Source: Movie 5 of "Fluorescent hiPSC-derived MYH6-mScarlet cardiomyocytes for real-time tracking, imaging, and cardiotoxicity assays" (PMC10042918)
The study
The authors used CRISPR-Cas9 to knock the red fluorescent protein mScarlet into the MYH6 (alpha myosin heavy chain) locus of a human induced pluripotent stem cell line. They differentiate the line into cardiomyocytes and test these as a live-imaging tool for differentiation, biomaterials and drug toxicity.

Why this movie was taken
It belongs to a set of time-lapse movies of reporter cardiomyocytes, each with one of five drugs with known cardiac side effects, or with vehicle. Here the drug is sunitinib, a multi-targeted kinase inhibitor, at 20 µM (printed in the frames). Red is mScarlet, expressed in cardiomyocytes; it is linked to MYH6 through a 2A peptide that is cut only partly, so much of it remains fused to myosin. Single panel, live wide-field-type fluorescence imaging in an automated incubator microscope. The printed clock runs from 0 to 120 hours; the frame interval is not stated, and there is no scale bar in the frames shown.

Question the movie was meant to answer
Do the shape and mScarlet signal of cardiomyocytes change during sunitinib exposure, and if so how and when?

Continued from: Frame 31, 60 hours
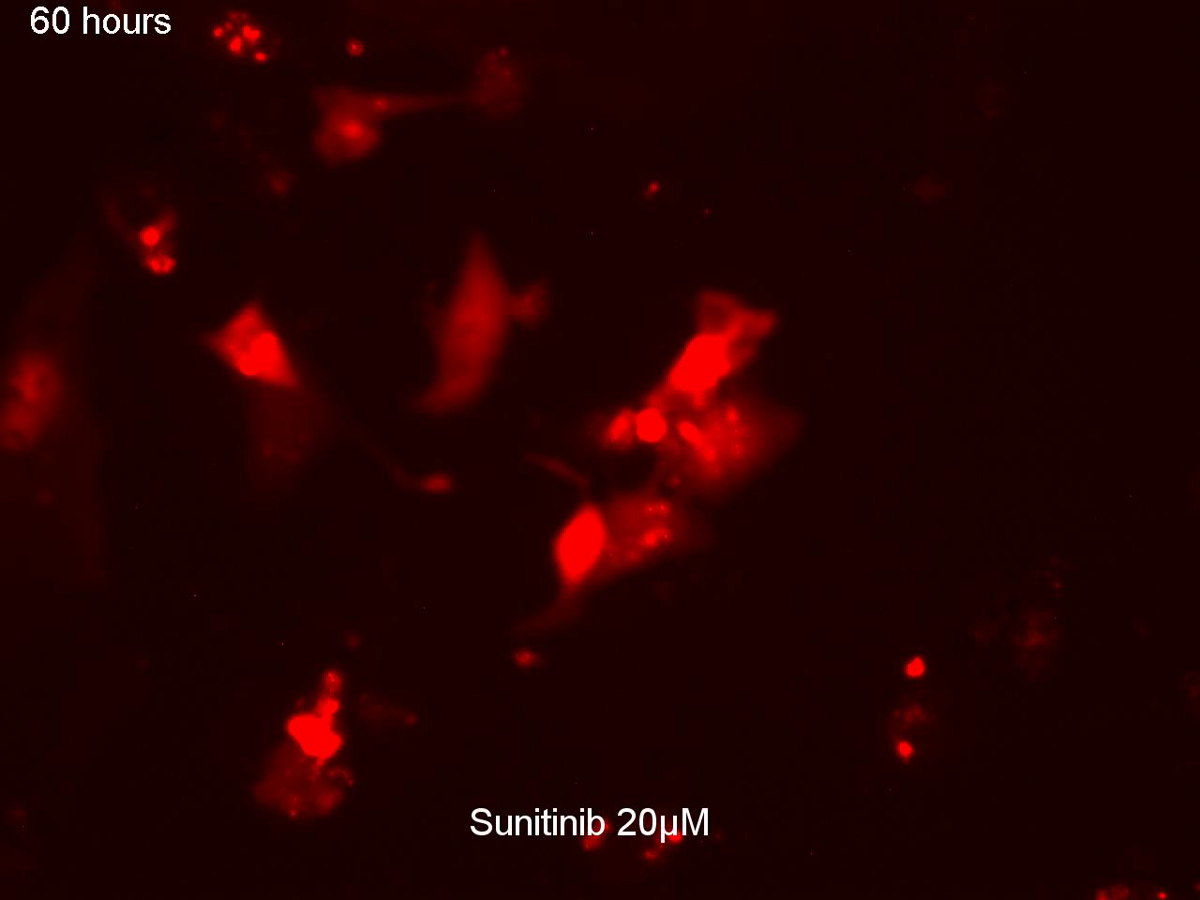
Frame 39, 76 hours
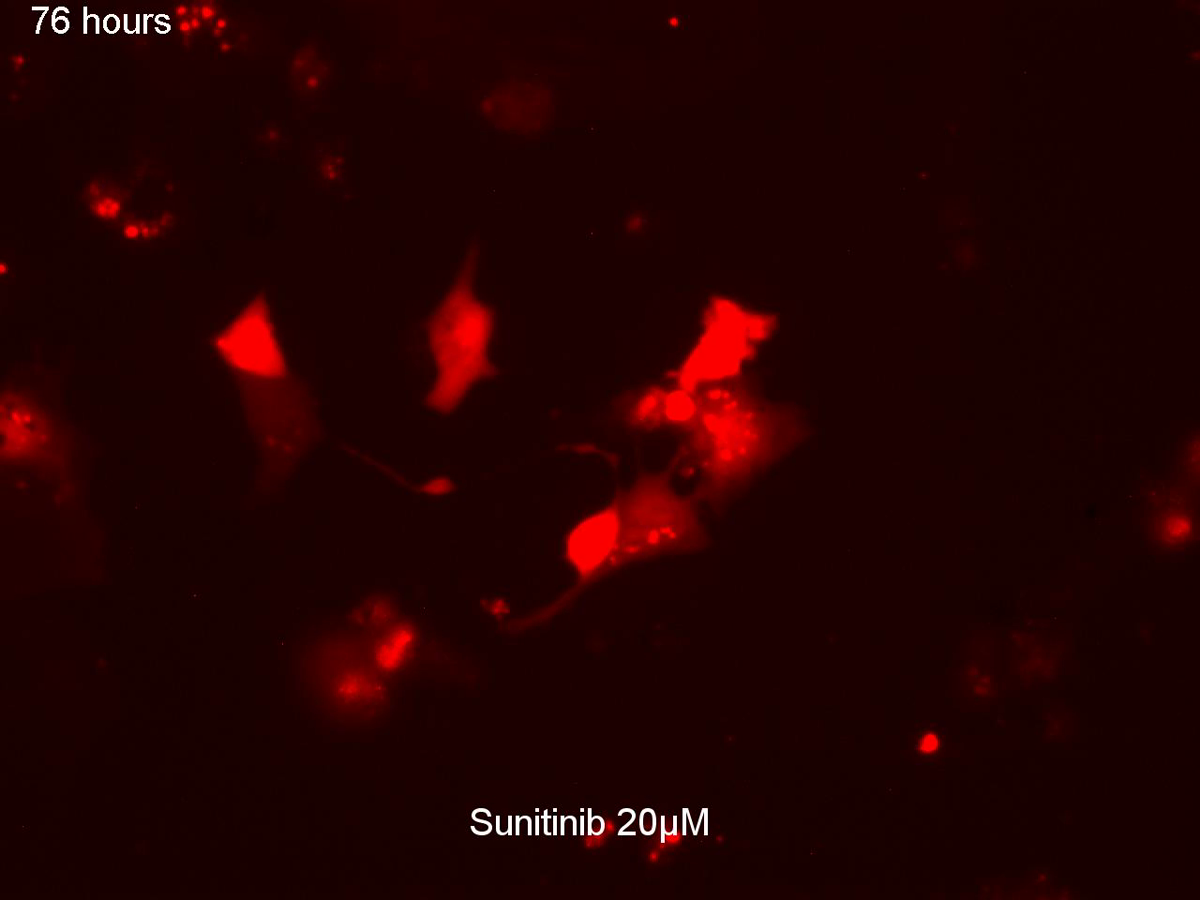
Death continues cell by cell, but the surviving cardiomyocytes settle into compact, anchored shapes. The cell at the upper left with a long process loses its diffuse mScarlet by 64 hours, within four hours, leaving only small granule clusters, while the dim round cell its process reached persists. That is too fast for MYH6 shutdown and protein decay alone, and fits rupture or detachment.

The collapsed lower-left cell's dense mass also breaks down by 64 hours, so that residue was less durable than I suggested at 60. Its fragments then fade slowly inside a blurred halo, perhaps a loosened corpse or debris being taken up.

The upper-left cell of the central group absorbs its side stub and shortens below a thin trailing tail. It loses about a third of its area but keeps its total signal, so it brightens by contracting and its membrane probably holds. The upper-right cell becomes bright throughout, probably by thickening. The former crescent cell and the small left cell keep their cytoplasm and fine processes, so some adhesion endures. Finer granules at the end may partly reflect sharper focus.

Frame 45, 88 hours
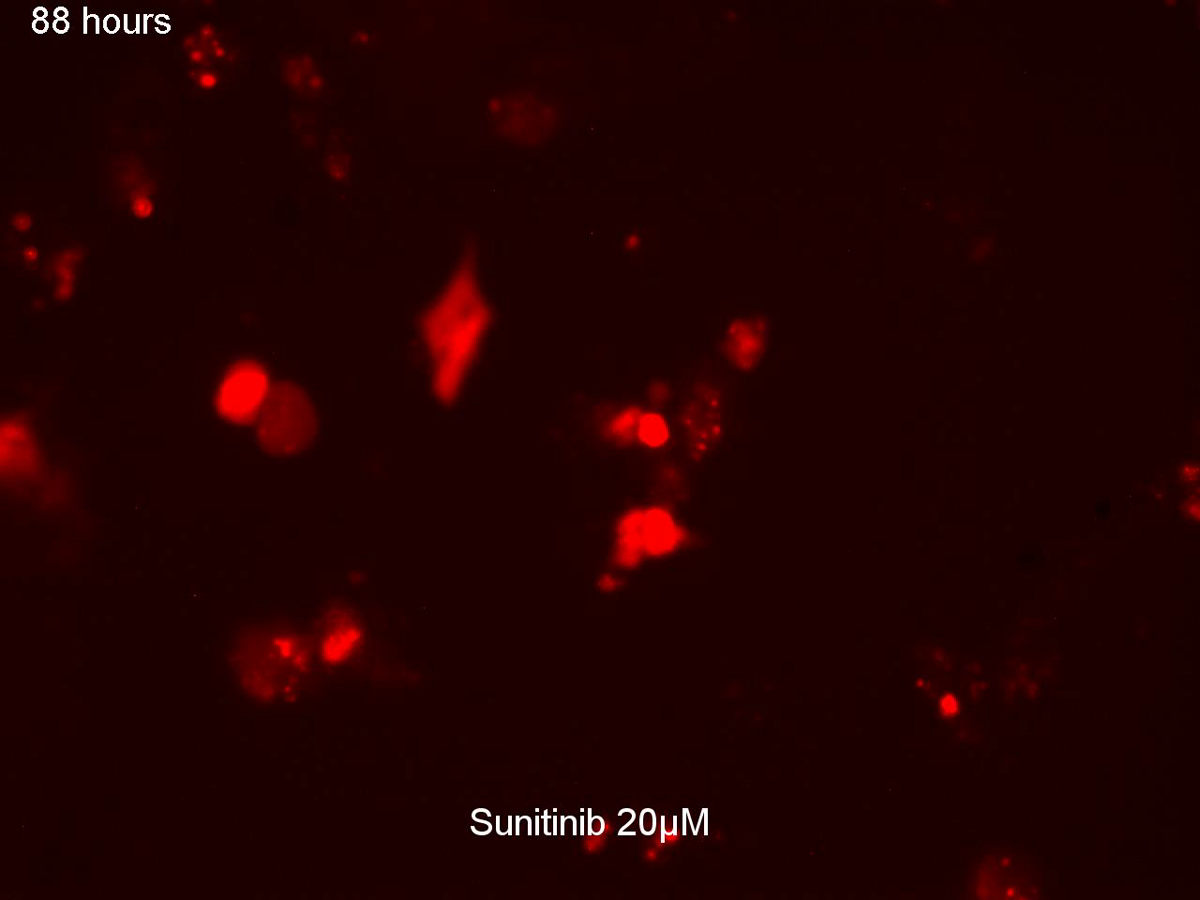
The cardiomyocytes now fail in clusters, so the "settled" anchored shapes I described at 76 hours were only a pause. The granule-rich spread cell in the central group goes first, contracting by 80 hours into a heap of round lobes, as in apoptotic blebbing. Between 80 and 84 hours it shrinks to dim granules, the bright upper-right cell largely vanishes, and the former crescent cell and its spread neighbour collapse into one lobed mass. That mass's long tail outlasts the collapse but is gone by 88 hours.

In the same four hours, the bright triangular cell left of the group blebs, then becomes a smooth oval. Its dim partner rounds into a sphere with diffuse mScarlet, so it has lost adhesion but probably not its membrane. Adjacent cells may fail together through lost mutual support or a shared energy threshold, though a disturbance could have helped detach weakened cells. The upper-left spindle cell stays anchored, and granule carriers still move, so susceptibility differs.

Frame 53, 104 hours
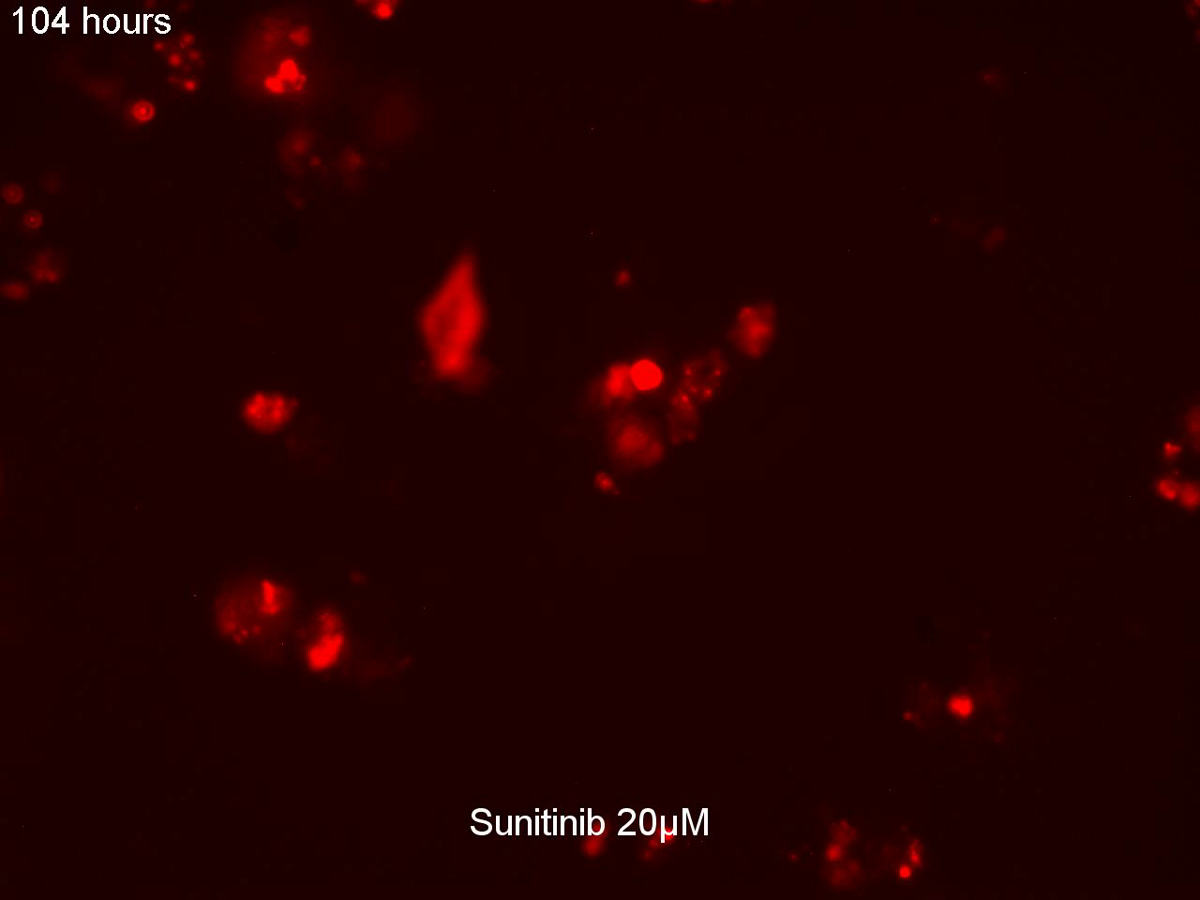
The cardiomyocytes rounded at 88 hours now lose their soluble contents, leaving the spindle cell as the clearest anchored survivor. By 92 hours the dim sphere left of the group has faded to a trace, so the intact membrane I inferred for it was short-lived. Its bright partner shrinks in place from a smooth oval to a granular cluster, and the pair together loses about 70% of its mScarlet in four hours, fitting membrane rupture that releases free mScarlet while bound, aggregated or lysosomal protein stays. A dim, spread cell at the left margin of the field, which had been drawing in, disappears in the same interval. In the central group, the lobed mass dims to a soft round body and moves up against the other remnants with its satellite granule, perhaps pulled by residual strands. These residues then barely change to 104 hours, arguing for stable protein rather than continuing synthesis.

The spindle cell keeps its diffuse mScarlet, but by 100 hours its lower end flares and by 104 its upper process shortens; this could be re-spreading or early failure.

A huge saturated mass near the top, first seen at 92 hours, is gone by 96, probably a drifting clump.

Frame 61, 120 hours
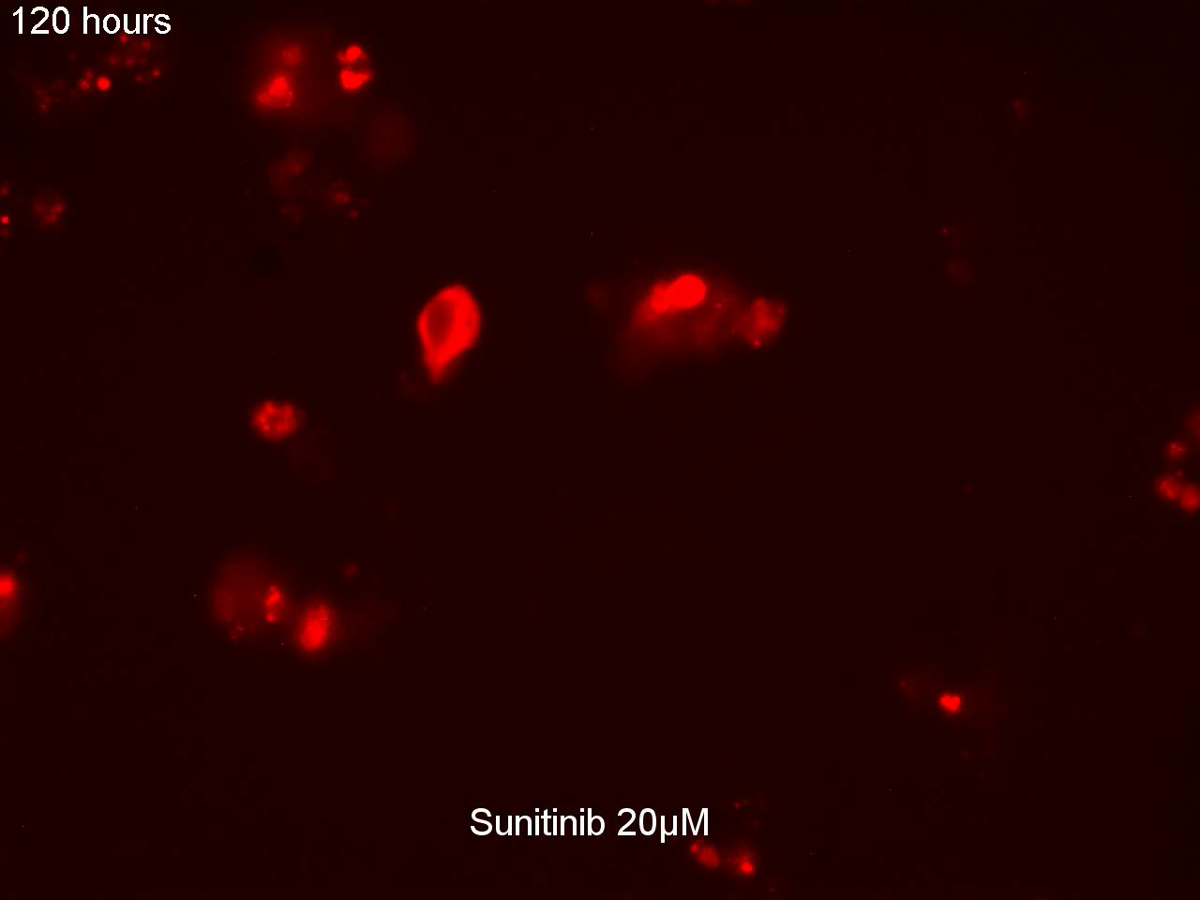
The last clearly intact cardiomyocyte, the spindle cell, is rounding up without obvious leakage. Its lower flare largely withdraws by 112 hours and its upper process is gone by 116, leaving a teardrop tapering to one probable remaining attachment; the flare at 104 was therefore early retraction, not re-spreading. From 104 hours its area falls by about a quarter but its total mScarlet by only about 5%, so it brightens by compaction and its membrane probably holds. The dark oval inside is probably the nucleus, excluding myosin-fused mScarlet, though free mScarlet could enter and a large vacuole is possible.

The central remnants stay in place until 112 hours, then draw together by 116 and shift toward the remnant of the upper-right cell, blurring by 120. They have probably loosened from the substrate, pulled by strands or a dim living cell.

The small left remnant persists as a granular ring, while granule carriers still travel elsewhere, supporting motile non-myocytes. Over five days, sunitinib exposure accompanies retraction, then staggered cell loss, and the field ends with about a fifth of its starting mScarlet. The vehicle field keeps nearly all of its signal and its main spread cells to 120 hours, so the loss, unlike the early retraction, is probably a drug effect.

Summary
MYH6-mScarlet reports the cardiomyocytes' alpha myosin programme. Its diffuse signal also suggests an intact membrane, while granules, present from the start and in vehicle too, probably hold lysosomal or aggregated protein. At 0 hours, cardiomyocytes in the central group and at the lower left are spread, alongside compact bodies that predate long exposure. Over 8–24 hours cells become angular, with concave free edges and sharper clefts, as expected when tension exceeds adhesion. Between 28 and 32 hours two bright cells in the central group lose most of their signal, and by 40 others draw into compact bodies with thin strands, although some re-extend. Loss is then staggered: one cell blebs and disappears at 40–48 hours, the large lower-left cell thickens and collapses by 60, and much of the central group fails at 80–84. Rounded cells lose diffuse mScarlet by 92. At 120 hours one clearly intact cardiomyocyte remains, rounded to a teardrop, among granular remnants. In other work, sunitinib at 3 µM disrupts the sarcomeres of human iPSC cardiomyocytes within 72 hours (PMC8493690), and it suppresses AMPK signalling and viability in a rat cardiomyocyte line (PMC6764339). This movie measures none of these causes.

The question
Yes, with limits. Shape and mScarlet both change during exposure. Retraction is visible by 24 hours, compact bodies with thin processes by 52, and few recognisable cells remain by 120. The signal does not fade evenly: it concentrates as cells contract (52 and 76 hours), then drops within four hours or less as individual cells rupture or detach, mostly between 28 and 92 hours. The field ends with about a fifth of its starting mScarlet. The vehicle movie ends with nearly all of its signal and its main cells still present, although they also retract and re-spread. Early shape change is therefore not specific to sunitinib, whereas the loss of cells probably is. Brightness reports thickness and retention as well as MYH6 expression. The 0, 24, 52, 76 and 120 hour frames show the sequence. The clock advances two hours per frame, but each image is shown twice, so events are timed only to four hours. One field per condition, saturation, focus changes, drifting clumps and the absence of a death marker limit timing and mechanism.

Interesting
Compaction can precede death: the large lower-left cell brightens by 52 hours and is lost by 60, and the cell above the group shrinks for 16 hours before blebbing. It is not a reliable clock, because the spindle cell compacts at 60–76 hours and is still present at 120. I am fairly confident of the sequence, less of its generality; z-stacks with a volume dye and a caspase or membrane-permeability dye would test it.

Neighbours fail together at 80–84 hours, after mostly isolated losses. Lost mechanical support, gap-junction signals or a shared energy threshold could explain this, as could a disturbance or chance. Confidence is low; compare death times with contact maps across many fields, with and without gap-junction blockers.

Granule clusters travel as intact units throughout, some with faint halos, while spread cardiomyocytes mostly stay put. They may be non-myocytes clearing mScarlet debris, which would make total mScarlet signal a poor viability measure. I am moderately confident they are cellular, less so of their identity; use a membrane dye, lysosomal dye and fibroblast or macrophage markers, or add unlabelled cells and look for uptake.

